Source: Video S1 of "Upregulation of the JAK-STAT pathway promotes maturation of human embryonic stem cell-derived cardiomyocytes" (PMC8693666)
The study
The authors make cardiomyocytes (heart muscle cells) from human embryonic stem cells and test whether interferon-gamma (IFN-γ), which activates JAK-STAT signalling, affects how mature they become.

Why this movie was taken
It is one of two representative calcium recordings meant for comparing control and IFN-γ-treated cells. The caption says spontaneously contracting ES03-derived cardiomyocytes cultured in RPMI/B27; the main text calls the cells H7-derived. No treatment is named, so this may be the untreated control, but that is not certain. Cells carry GCaMP6s, a genetically encoded calcium sensor (green, brighter when calcium rises). Top: one fluorescence field with a region outlined in red, marked by a cross. Bottom: a plot for the intensity of that region (red) against time, with a printed axis from 0.27 to 10.0 s. There are 187 frames, roughly 0.05 s apart judging from the axis. No scale bar.

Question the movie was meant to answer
How does the calcium signal in these cells behave over time, and what are the shape and speed of any changes?

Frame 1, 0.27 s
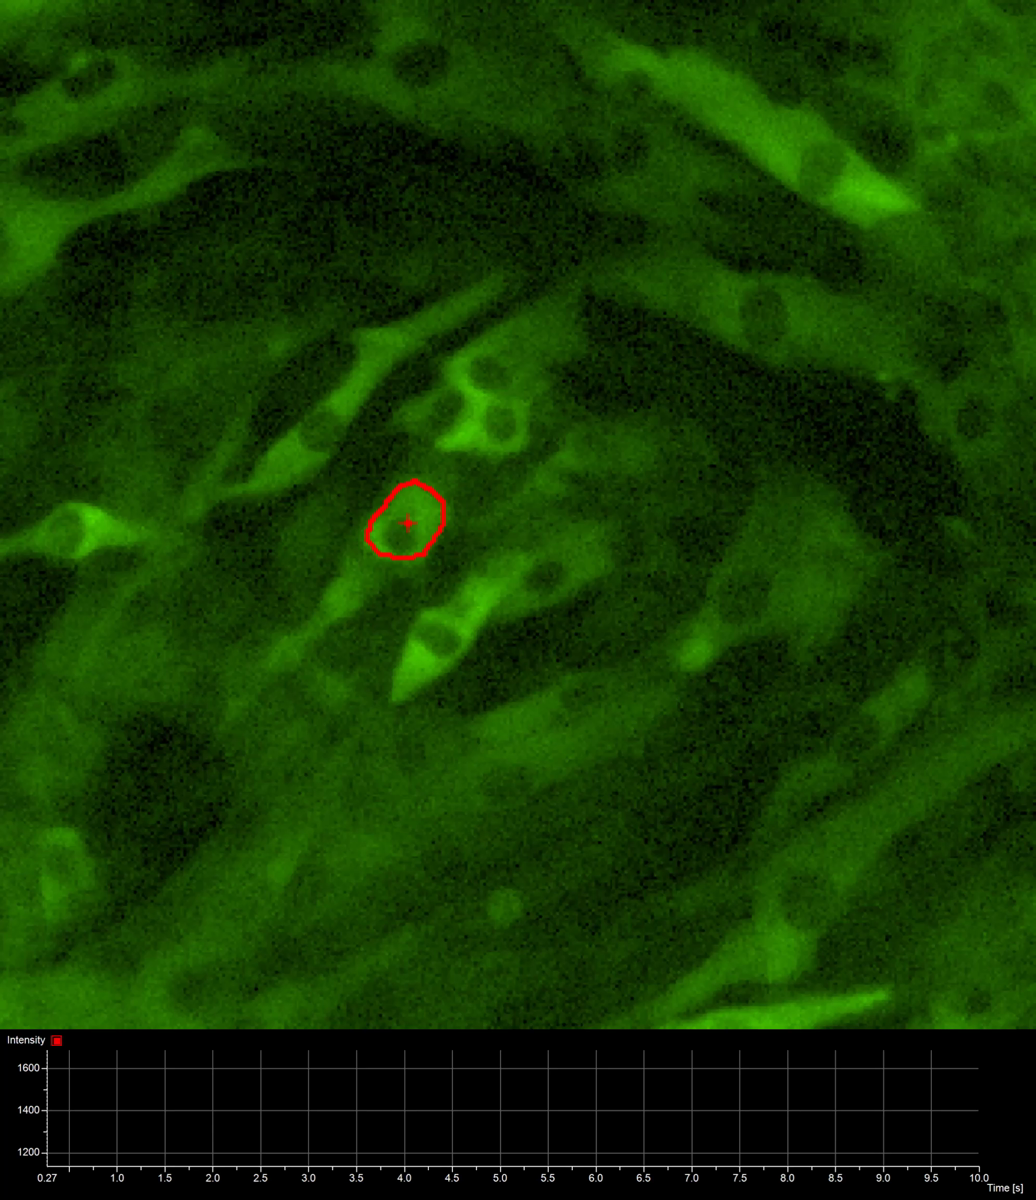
These heart muscle cells, made from human embryonic stem cells, form a crowded layer of mostly elongated, spindle-shaped cells in several directions. In cardiomyocytes generally, an action potential opens L-type calcium channels, and the entering calcium triggers further release from the sarcoplasmic reticulum through ryanodine receptors. The rise drives contraction, then SERCA pumps calcium back into the store and the sodium-calcium exchanger expels the rest. Stem-cell-derived cardiomyocytes often fire without pacing, and gap junctions can spread the excitation. They usually lack T-tubules and have less developed stores, so the height, rise and decay of each transient help gauge maturity, the property the study tests with IFN-γ. Whether these cells were treated is not stated. GCaMP6s is a slow sensor, so it will probably blunt the upstroke and prolong the decay.

One frame with an empty trace cannot place the cells in their beat: brightness alone does not separate high calcium from plentiful sensor. The brightest cells may simply express more sensor, so brightness cannot be compared between cells as calcium. Their nuclei stand out as dark ovals because GCaMP6s is largely kept out of them, so the signal mainly reports cytosolic calcium, and the clear contrast across the layer fits cytosolic calcium being raised at this moment.

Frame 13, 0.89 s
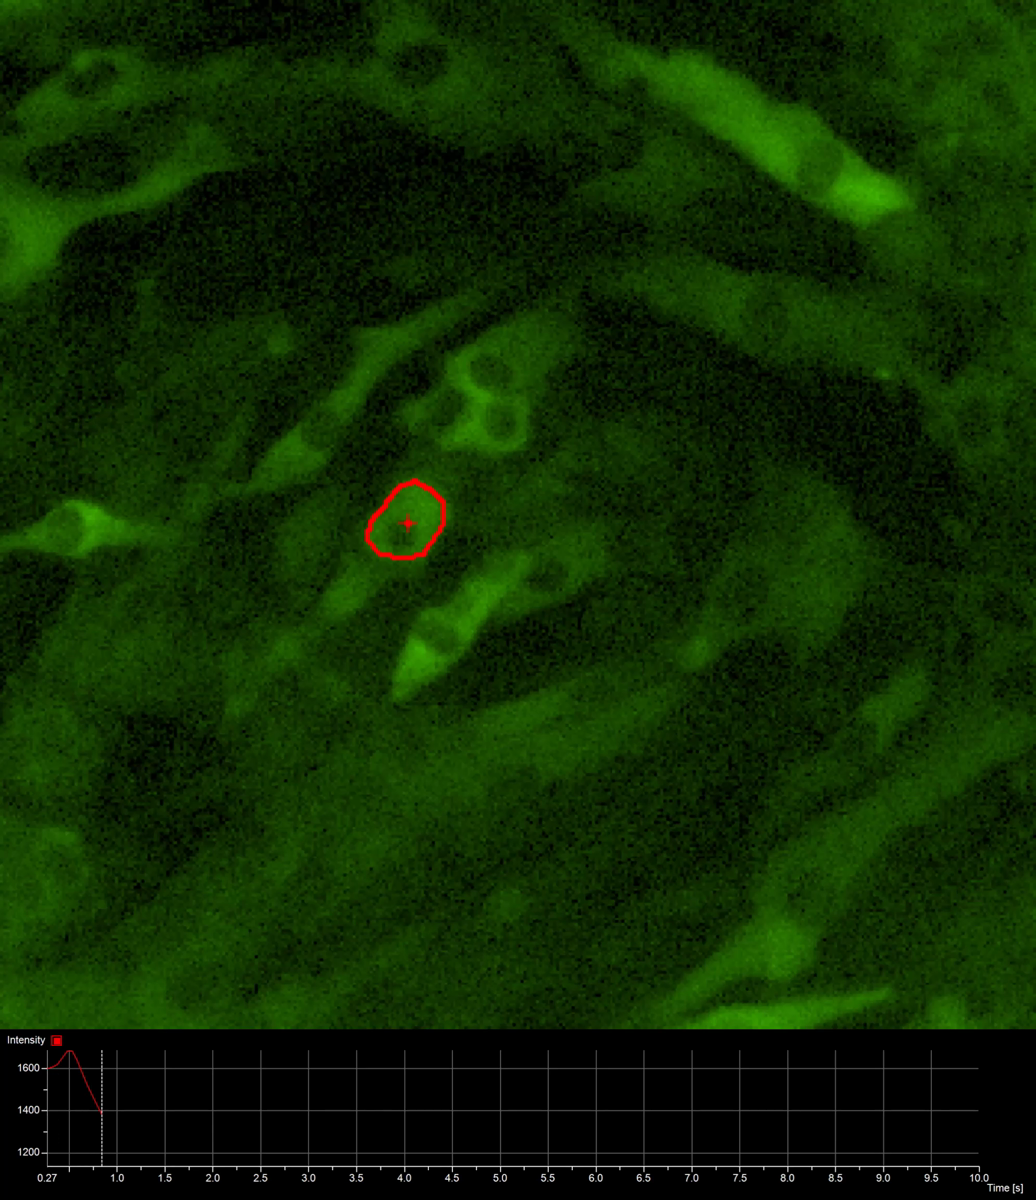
The cells are finishing a beat: cytosolic calcium crests and is now being cleared. In the outlined region, the GCaMP6s signal climbs from about 1600 to nearly 1690 at roughly 0.5 s, then falls steadily to about 1380 by 0.84 s on the plot. The recording therefore opened with calcium already high, so the full upstroke and starting level remain unknown.

The fall probably reflects SERCA refilling the sarcoplasmic reticulum and the sodium-calcium exchanger expelling calcium, slowed in appearance by the sensor. Much of the surrounding layer dims over the same period, consistent with electrically coupled cells sharing a beat. The large spindle-shaped cell stays comparatively bright, perhaps because of high sensor expression or weak calcium cycling. Its end also shifts slightly, which could be its own relaxation or neighbours pulling on it.

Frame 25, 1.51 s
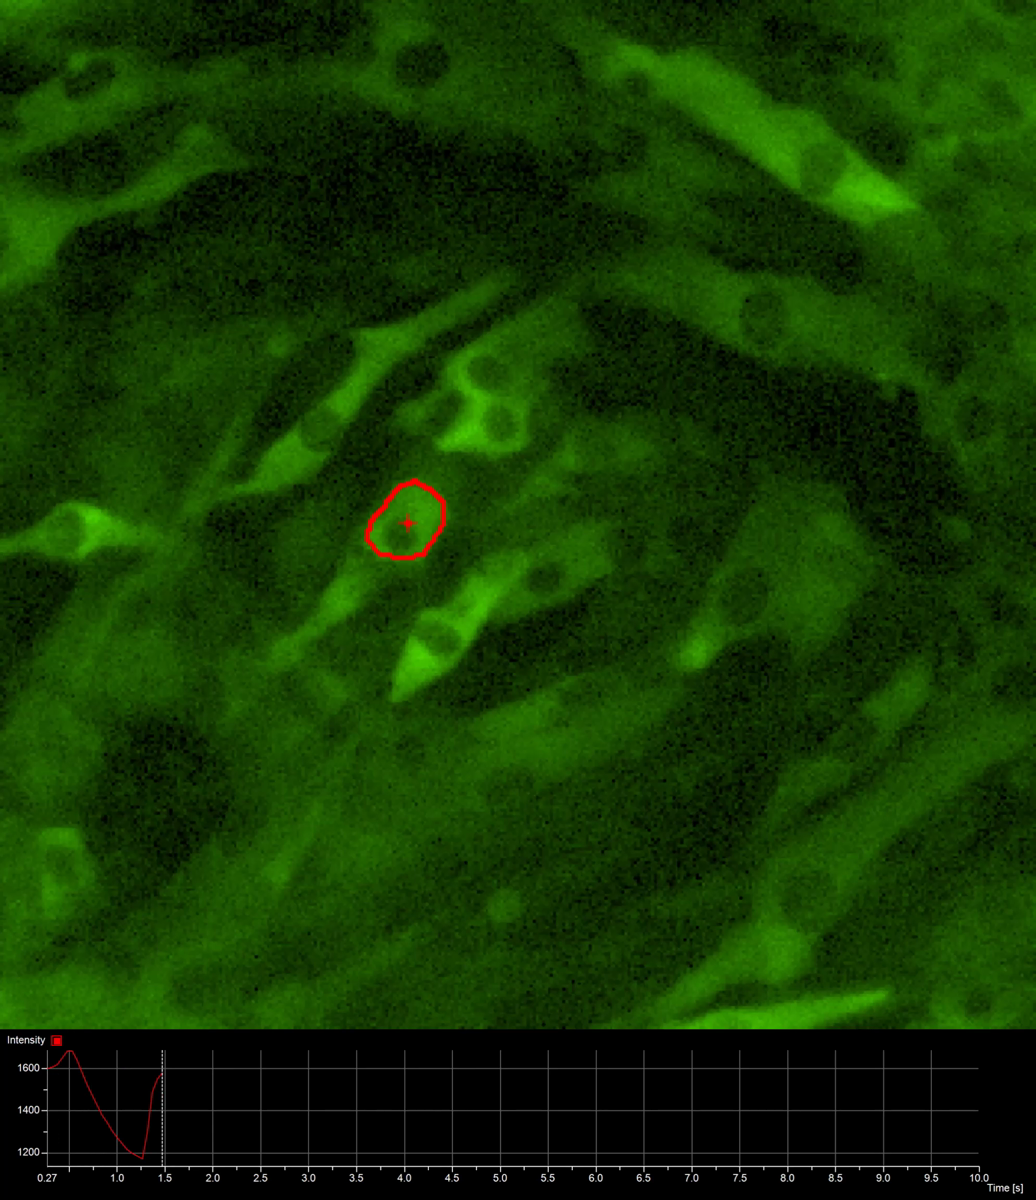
The cells clear calcium almost to the end of one beat, then fire again. In the outlined region, GCaMP6s falls ever more slowly to about 1170 near 1.27 s, as expected when SERCA and the exchanger work against a shrinking cytosolic load. The next beat begins before a clear resting plateau, so 1170 may not be the true resting level. The signal then jumps to about 1500 within roughly 0.1 s and slows near 1580, still rising. This fast-then-slow upstroke probably reflects L-type entry triggering store release, then release waning and the sensor lagging. The recording's opening creep from 1600 to 1690 was probably the same late phase.

Cells across the layer brighten together between 1.31 and 1.41 s, so excitation spreads too fast to order at this frame rate, consistent with gap-junction coupling. The large spindle-shaped cell also dims and recovers, so it does cycle calcium; high sensor expression now explains its brightness better than weak cycling.

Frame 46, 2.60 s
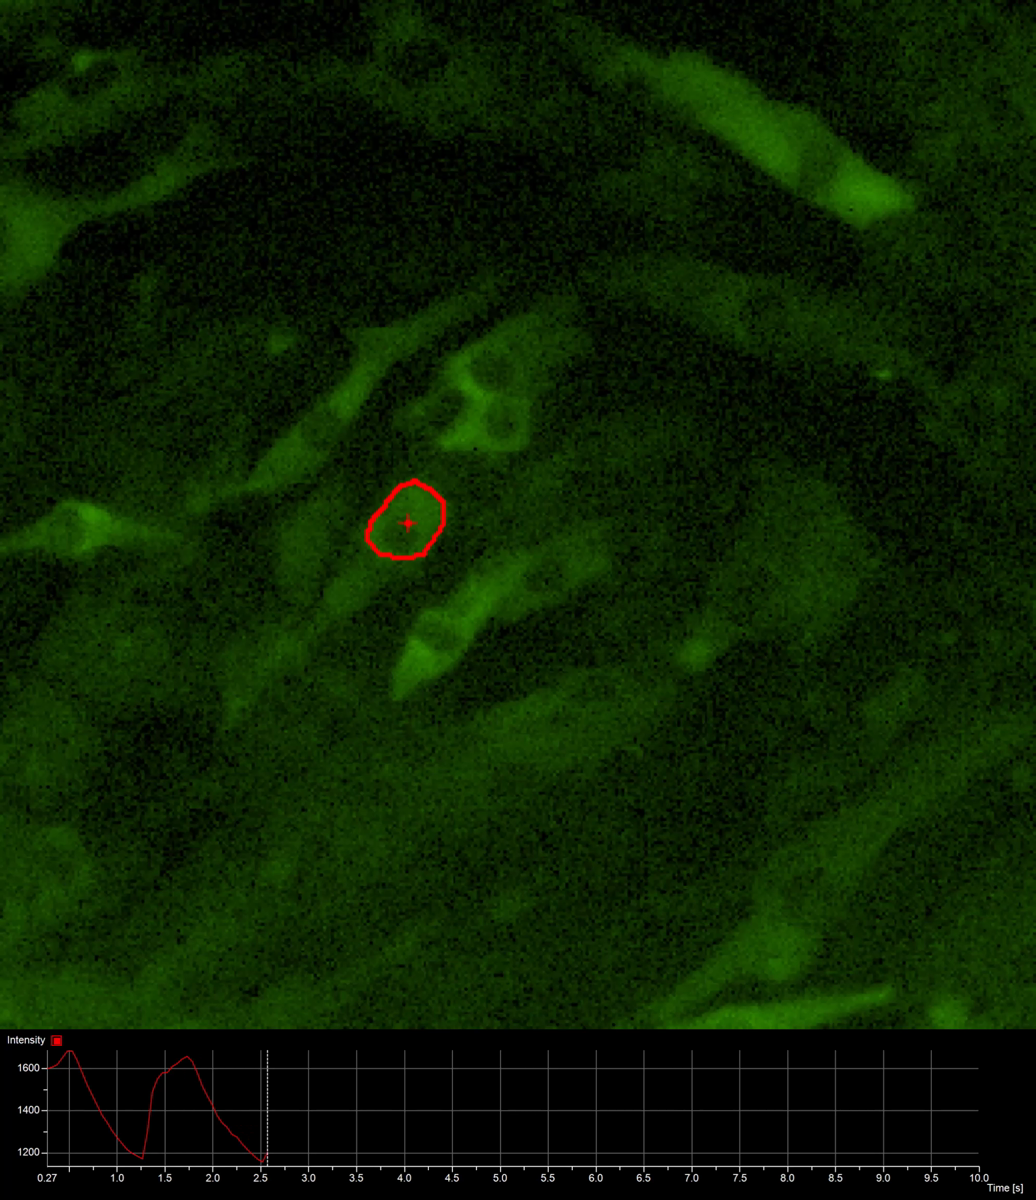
The cells complete their first full beat on record and return almost to where they started, so calcium entry and removal roughly balance over the cycle. In the outlined region, GCaMP6s pauses near 1580, creeps to about 1655 near 1.73 s, then falls to about 1160 by 2.52 s. That late creep supports reading the recording's opening rise as the same phase. The rise takes about 0.45 s, mostly in its first 0.1 s, and the fall about 0.8 s, reaching halfway in roughly 0.3 s. Peaks and troughs both repeat about 1.25 s apart, near 48 beats per minute, suggesting a regular pacemaker, though two cycles are few.

While the layer dims, one cluster of cells near the region does something different: a patch of its cytosol brightens by about 14% near 2.35 s, and a limb of cytosol above it brightens by nearly a fifth about 0.1 s later, both before the next upstroke. The nuclei beside them stay put, so local calcium release from the store is the likelier cause, and the sequence could be a small wave. Spontaneous sparks do occur in human stem-cell-derived cardiomyocytes (PMC3567046). Many nuclei lose contrast as the cytosol around them darkens. A slight final upturn may be the third beat starting, and no flat resting phase appears.

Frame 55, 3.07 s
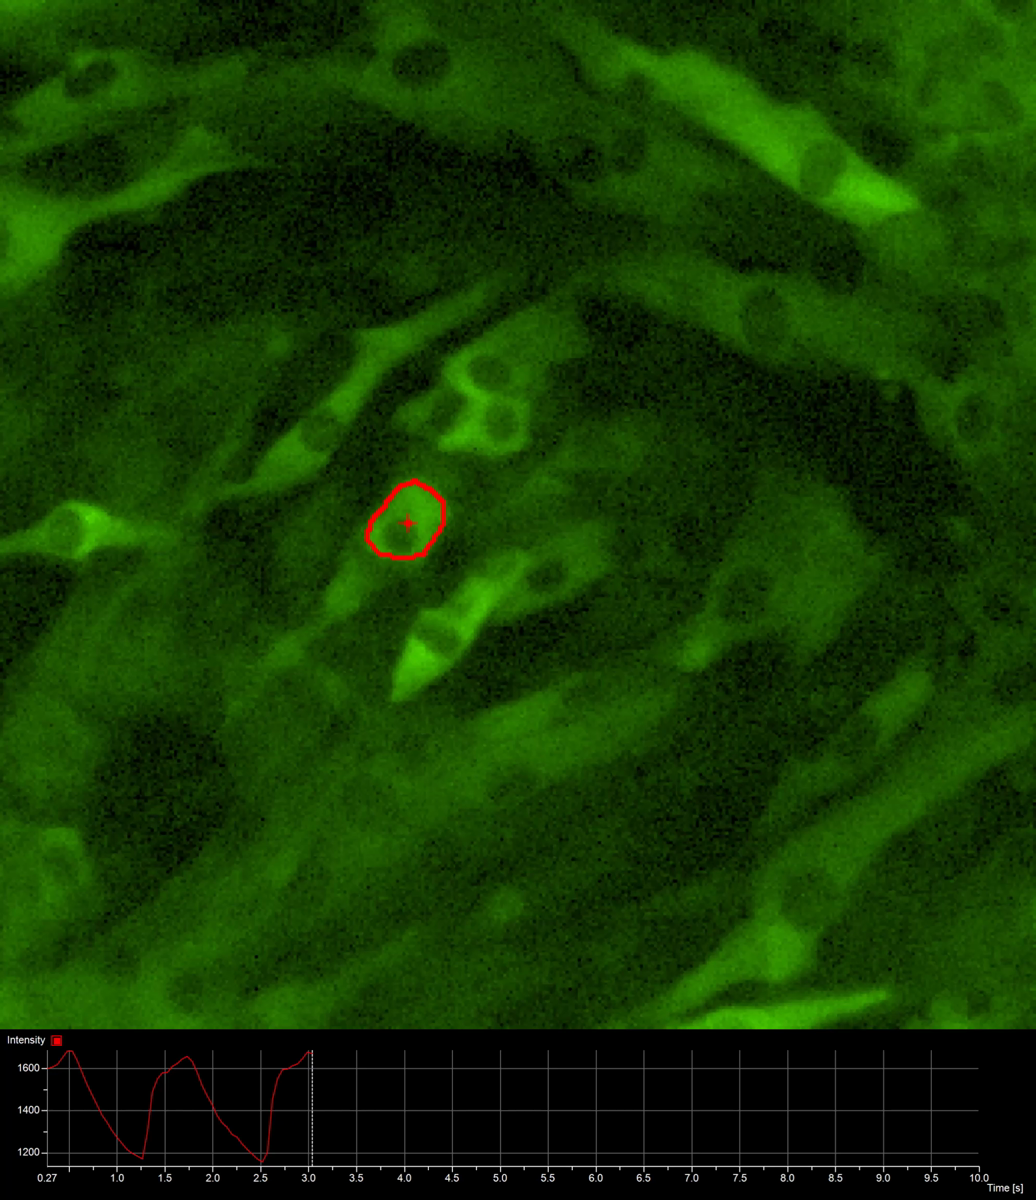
The cells fire a third beat, confirming that the slight upturn in the last note was its start. In the outlined region, GCaMP6s jumps from about 1160 to nearly 1600 within roughly 0.2 s, slows, then creeps to about 1680 by 3.0 s. The upstroke begins about 1.25 s after the previous one, strengthening the case for a regular pacemaker, probably within this coupled tissue. The similar height suggests that the sarcoplasmic reticulum refills enough between beats to support a comparable release.

Cells throughout the layer brighten together by 2.65 s, and their nuclei stand out again as cytosolic calcium rises. The late creep is not peculiar to the outlined cell: the large spindle-shaped cell and many flat cells also climb slowly to a crest near 3.0 s, while the cluster beside the region and the thin process below it peak early and then level off or dim. The outlined cell's dark nucleus keeps its place, so shifting cytosol is a weak explanation. Waning release with sensor lag remains likelier for the creep, with cells differing in how long calcium keeps rising. Clearance has not visibly begun in the trace.

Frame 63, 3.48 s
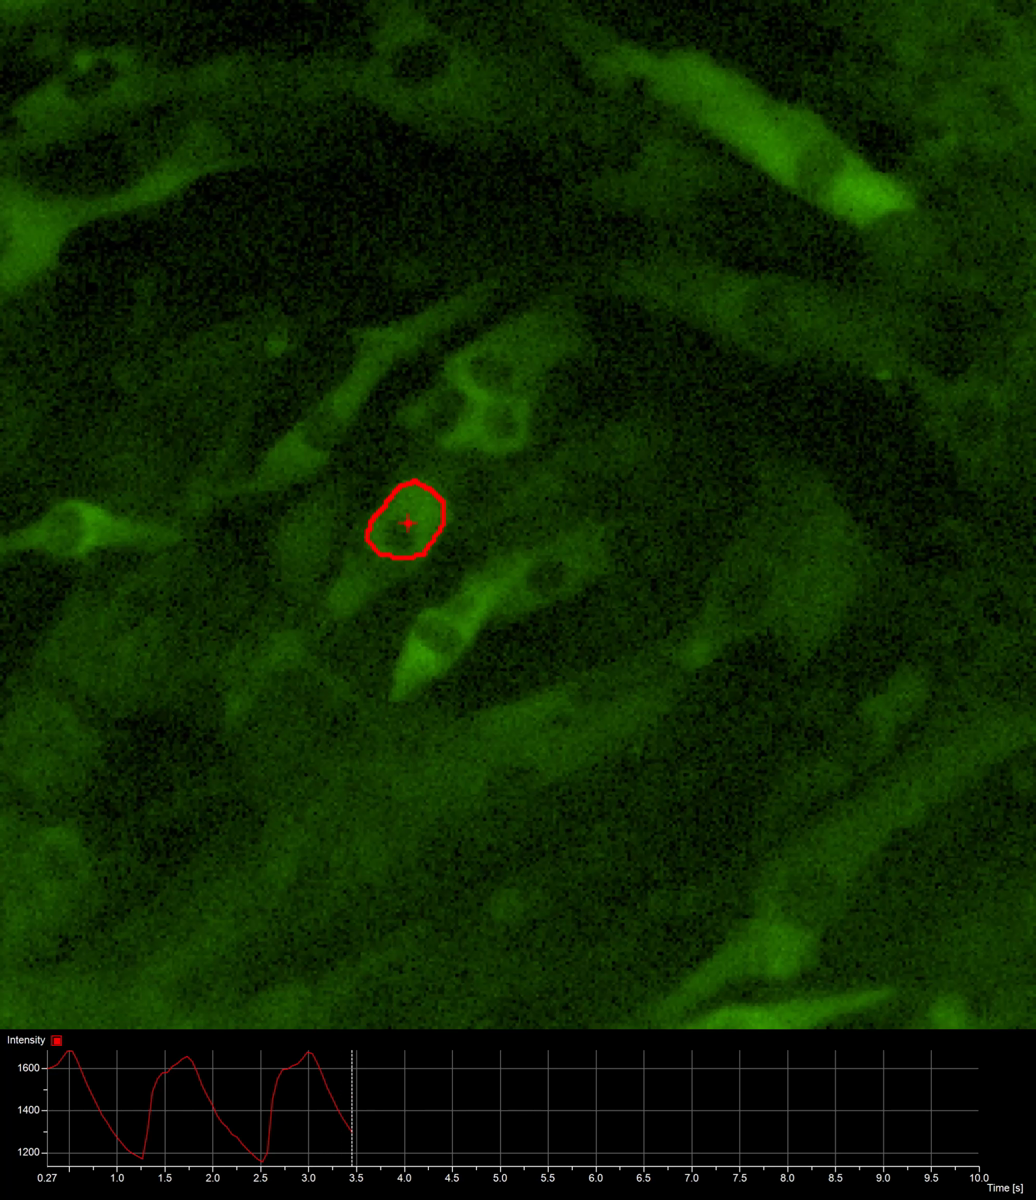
The cells are now clearing the calcium of their third beat and are partway through relaxation. In the outlined region, GCaMP6s peaks near 1680 at about 3.0 s and falls to about 1300 by 3.45 s, passing the halfway point roughly 0.27 s after the peak. The two earlier falls followed nearly the same course. So removal, probably mostly by SERCA, with the sodium-calcium exchanger exporting the rest, is consistent from beat to beat, although slow calcium unbinding from the sensor may set part of this pace. The decline is smooth, with no secondary bump to suggest a mistimed release.

The surrounding layer dims over the same period and many nuclei fade into the darker cytosol, as expected if coupled cells repolarise and clear calcium together. The large spindle-shaped cell stays brighter than its neighbours while dimming, again favouring high sensor expression. With three peaks about 1.25 s apart, the rhythm remains steady. The trough has not yet been reached, so the true resting level is still unknown.

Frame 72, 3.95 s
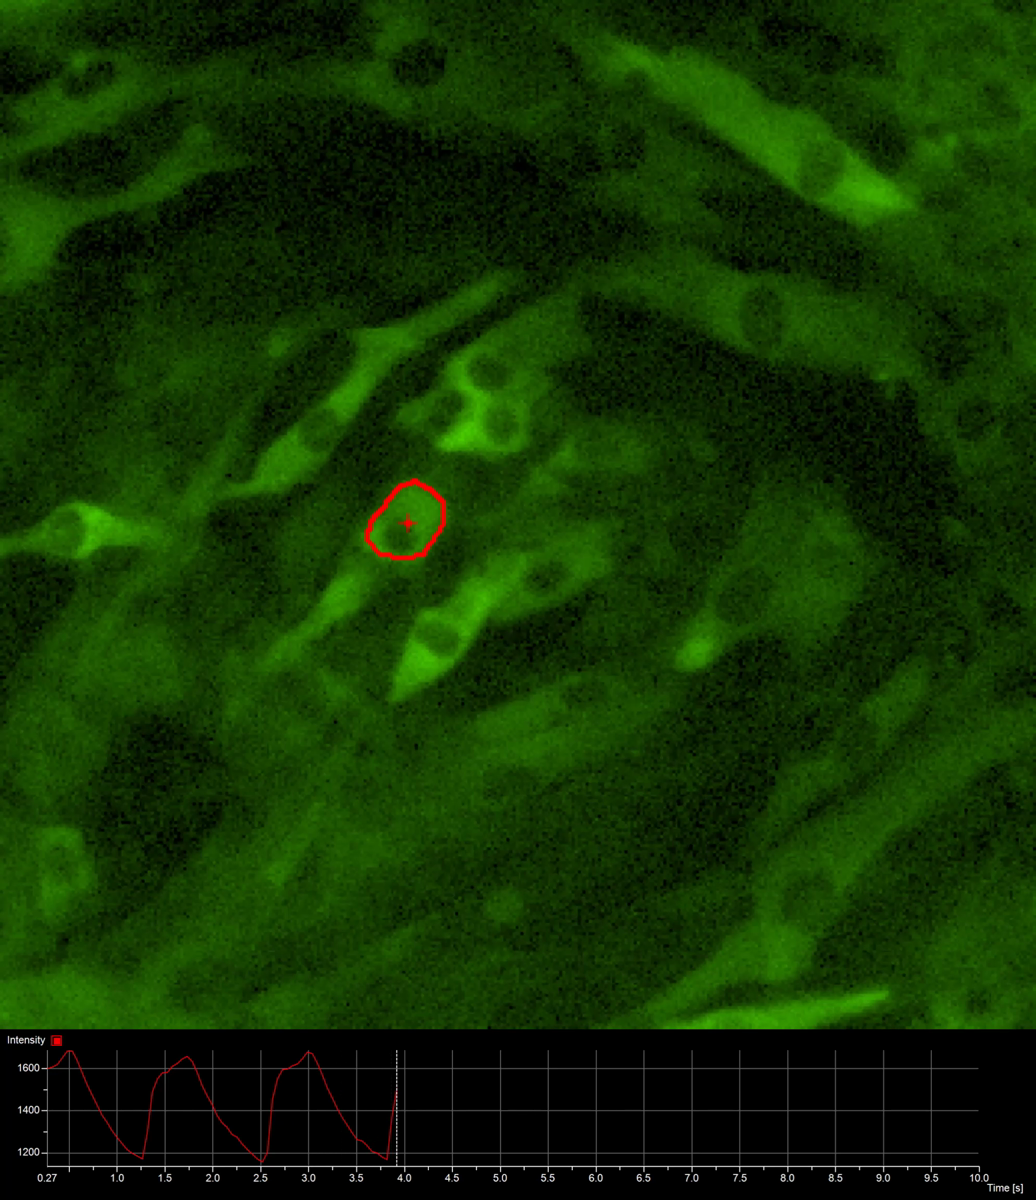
The cells finish clearing their third beat and fire a fourth, keeping the rhythm: upstrokes now begin near 1.27, 2.55 and 3.82 s, still about 47 to 48 per minute. In the outlined region, GCaMP6s falls more slowly after about 3.5 s, reaching roughly 1165, then jumps to about 1500 within 0.1 s. The troughs have stayed within about 15 units, so no diastolic calcium build-up shows; removal appears to keep pace with entry. The fall still does not flatten, leaving true rest unresolved.

A limb of cytosol in the cluster near the region brightens again just before the beat, by 3.84 s, while the outlined cell is still falling, so another small local release is probable there. Cells across the layer are dim at 3.79 s and brightening by 3.89 s, with many brighter still by 3.95 s, so the upstroke spans more than one frame. Such steep rises suggest triggered store release, though L-type entry alone could contribute much of it in immature cells. The large spindle-shaped cell has so far gained proportionally less than many neighbours, through slower or weaker calcium cycling or a higher sensor baseline.

